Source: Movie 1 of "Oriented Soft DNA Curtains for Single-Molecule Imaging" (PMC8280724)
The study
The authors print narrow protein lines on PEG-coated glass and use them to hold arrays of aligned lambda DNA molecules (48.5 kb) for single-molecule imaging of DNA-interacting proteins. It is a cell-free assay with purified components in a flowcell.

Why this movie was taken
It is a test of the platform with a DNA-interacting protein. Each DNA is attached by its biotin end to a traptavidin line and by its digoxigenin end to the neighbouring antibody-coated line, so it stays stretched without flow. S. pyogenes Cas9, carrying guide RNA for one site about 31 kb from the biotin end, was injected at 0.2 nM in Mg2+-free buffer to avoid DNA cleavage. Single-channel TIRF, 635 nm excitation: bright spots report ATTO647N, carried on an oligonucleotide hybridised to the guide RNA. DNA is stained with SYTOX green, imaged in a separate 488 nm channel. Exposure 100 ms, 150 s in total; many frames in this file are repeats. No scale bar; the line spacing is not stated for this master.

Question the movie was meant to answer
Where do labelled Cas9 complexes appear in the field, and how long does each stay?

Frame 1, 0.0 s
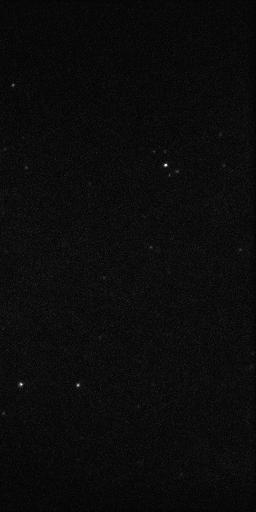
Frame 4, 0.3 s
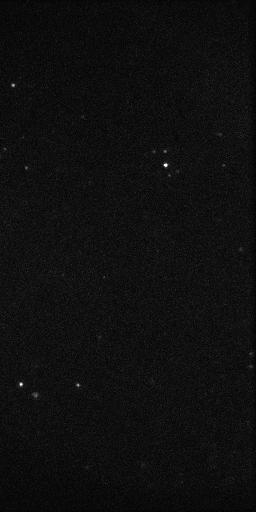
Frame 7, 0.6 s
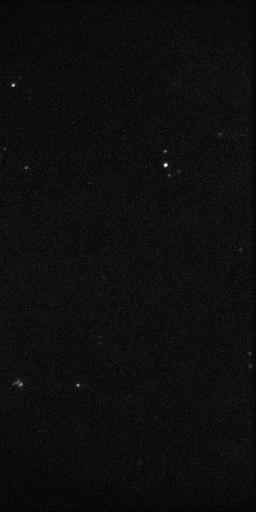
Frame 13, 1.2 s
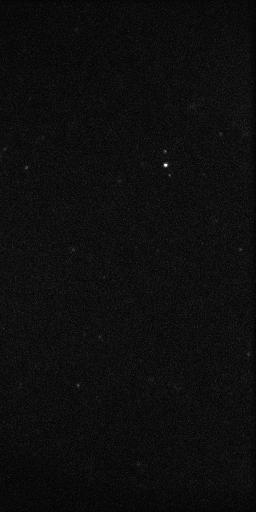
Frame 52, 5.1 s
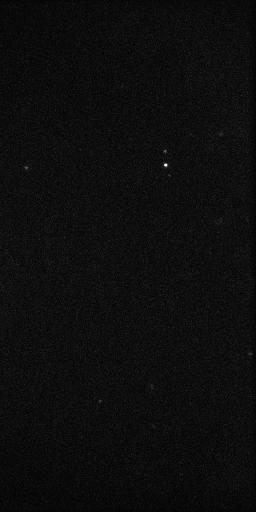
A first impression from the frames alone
Held complexes may form two mirror-image rows about an anchoring line, as alternating DNA orientation predicts. Seen: wandering, probably loose-DNA signals recur at about 43%, 75% and 91% of field height. The first gap is about twice the second, which suggests an unmarked line near 59%. Measured from that line, the field-border hold (0 to about 91 s) and the complex held from 124.7 s lie about 0.6-0.65 of a gap below it. Several early complexes (two at 0.0 s, two at 1.2 s) lie about 0.65 of a gap above it. Background: each DNA runs from a biotin line to the neighbouring antibody line, so the target lies 64% from the biotin end. Inference: if the two line types alternate, orientation flips in successive gaps and target rows should mirror about each biotin line. One downward fraction would then alternate between 0.64 and 0.36. This may explain the summary's shorter holds near 0.4 without off-target binding. The pattern is post hoc, uses few spots, and the early upper-row complexes include brief ones.

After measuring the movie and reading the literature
Anchor line likely real; mirrored Cas9 rows unsupported
The hidden anchoring line the reader inferred is probably there, but all DNA in this assay is laid the same way round by flow, and the row above the line holds Cas9 only briefly, so alternating DNA orientation is not supported.

The tests this claim most needs, independent line positions from the DNA channel and a second guide, cannot be run: the file has one channel and the paper has one movie. What follows rests on this field and the paper's pooled data.

The reader claimed an unmarked anchoring line near 59% of field height, and Cas9 target rows mirrored about it because DNA orientation flips between gaps.

The line is probably real. Brief Cas9 contacts draw out vertical columns. Four of seven columns near this level stop at it; three have contacts on both sides. Edge contrast peaks at y=300, and with blobs at 221, 384 and 466 px the level fits an even 81.55-px ladder, 159 nm per pixel if the spacing is the 13 um listed for this master.

The rows are not equivalent. Below, two complexes stay at least 25 s and about 90 s at 0.61-0.66 of the gap. Above, six tracks at about 0.36 total 16.5 s, the longest 5.7 s. Their clustering is marginal (p=0.065), and one of four main sites lies on a contact column. Shifted line phases match the mirror count 30% of the time; the dwell rank of 1.2% becomes 24% without one molecule.

Against my reading: alternation scores slightly more dwell than uniform orientation (133 s against 118 s), and no track lies at 0.64 in the upper gap at the set tolerance. Both totals come from the same two holds, so the movie alone does not decide.

The paper does. All lines are traptavidin, all receive antibody, and one flow direction carries each free digoxigenin end to the next line. A tag at 14.7 kb gave one peak at 14.3 kb in 65 DNAs, with practically nothing elsewhere. In 172 DNAs and 902 events Cas9 gave one binding peak near 31 kb, and mean dwell is long only at 31.1 kb; near 16-17 kb, the mirror position, it stays below about 10 s. Flipped target binding would put a second long-dwell peak there.

Seen: the level, two long lower holds, brief upper contacts. Untested: which end is biotin in this field, and what each upper contact is bound to. The upper field does not continue the ladder and some long holds there fit neither model on it; I leave that unexplained.

Verdict: the line is probably right; mirrored target rows are a post hoc pattern that the assay design and the authors' orientation and dwell data contradict. A rare misoriented DNA remains possible.

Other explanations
(1) Orientation alternating by gap (the reader's idea), about 2%. For: level at 303 px probably real; low phase rank by dwell (1.2%); dwell totals slightly higher than uniform. Against: assay design; Fig. 3D; Fig. 4C; Fig. S11; rank becomes 24% without one molecule; upper dwells no longer than 5.7 s.
(2) Weak off-target hot spot at 16-18 kb on normally oriented DNA, about 15%, a sub-case of the best explanation. For: small bumps near 16.5 kb in Fig. 4C and near 16 kb in Fig. S11. Against: p=0.065; only 1 of 4 sites on a contact column.
(3) A few individually misoriented DNAs, about 5%. For: cannot be excluded per molecule. Against: near-empty tail in Fig. 3D.
(4) No line at 303 px, or a different line phase, about 10%. For: 3 of 7 columns have contacts on both sides; the upper field shows levels near 84 and 166 px that do not continue the lower ladder. Against: contrast peak and even spacing. 
Surface sticking may explain the off-column sites; not tested.

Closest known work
PMC8280724 (opened; source): same movie and system, uniform orientation and single target peak shown. PMC12175710 (opened; nearest other paper): double-tethered lipid curtains with a barrier for the biotin end and a separate antibody pedestal; orientation again set by flow. Differs in surface chemistry; no mirrored rows in the passages read. PMC13398501 (opened in part): flow-stretch protocol by users of the platform; nothing on mirrored rows in the passages read. PMC4106473 tried, not available. What is left as new: nothing biological; only a line spacing of about 81.5 px read out from contact columns in this file.

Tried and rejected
Period scan: broad, 79 px for all contacts but 117 px for tracks of 2 or more frames, dominated by blobs; not used, and it does not confirm 81.5 px. Orientation from contact density (paper: more binding on the left side of the DNA): upper/lower half 19/16, 20/24, 18/19 in the lower ladder, 21/13 and 11/16 above; uninformative, and gives no support for uniform downward. Extending the ladder upward fails: levels near 84 and 166 px are about 55 px from 221. On levels 84/166, holds at y 134-137 lie at 0.61-0.65 (downward); on the unbroken ladder, the 146-s and 70-s holds at y 165-167 lie at 0.31-0.34, which is against uniform downward and also against alternation, which predicts 0.64 there. Choice between the two is post hoc; not relied on. Only every third frame was available, so brief contacts are under-sampled; no duplicates among kept frames.

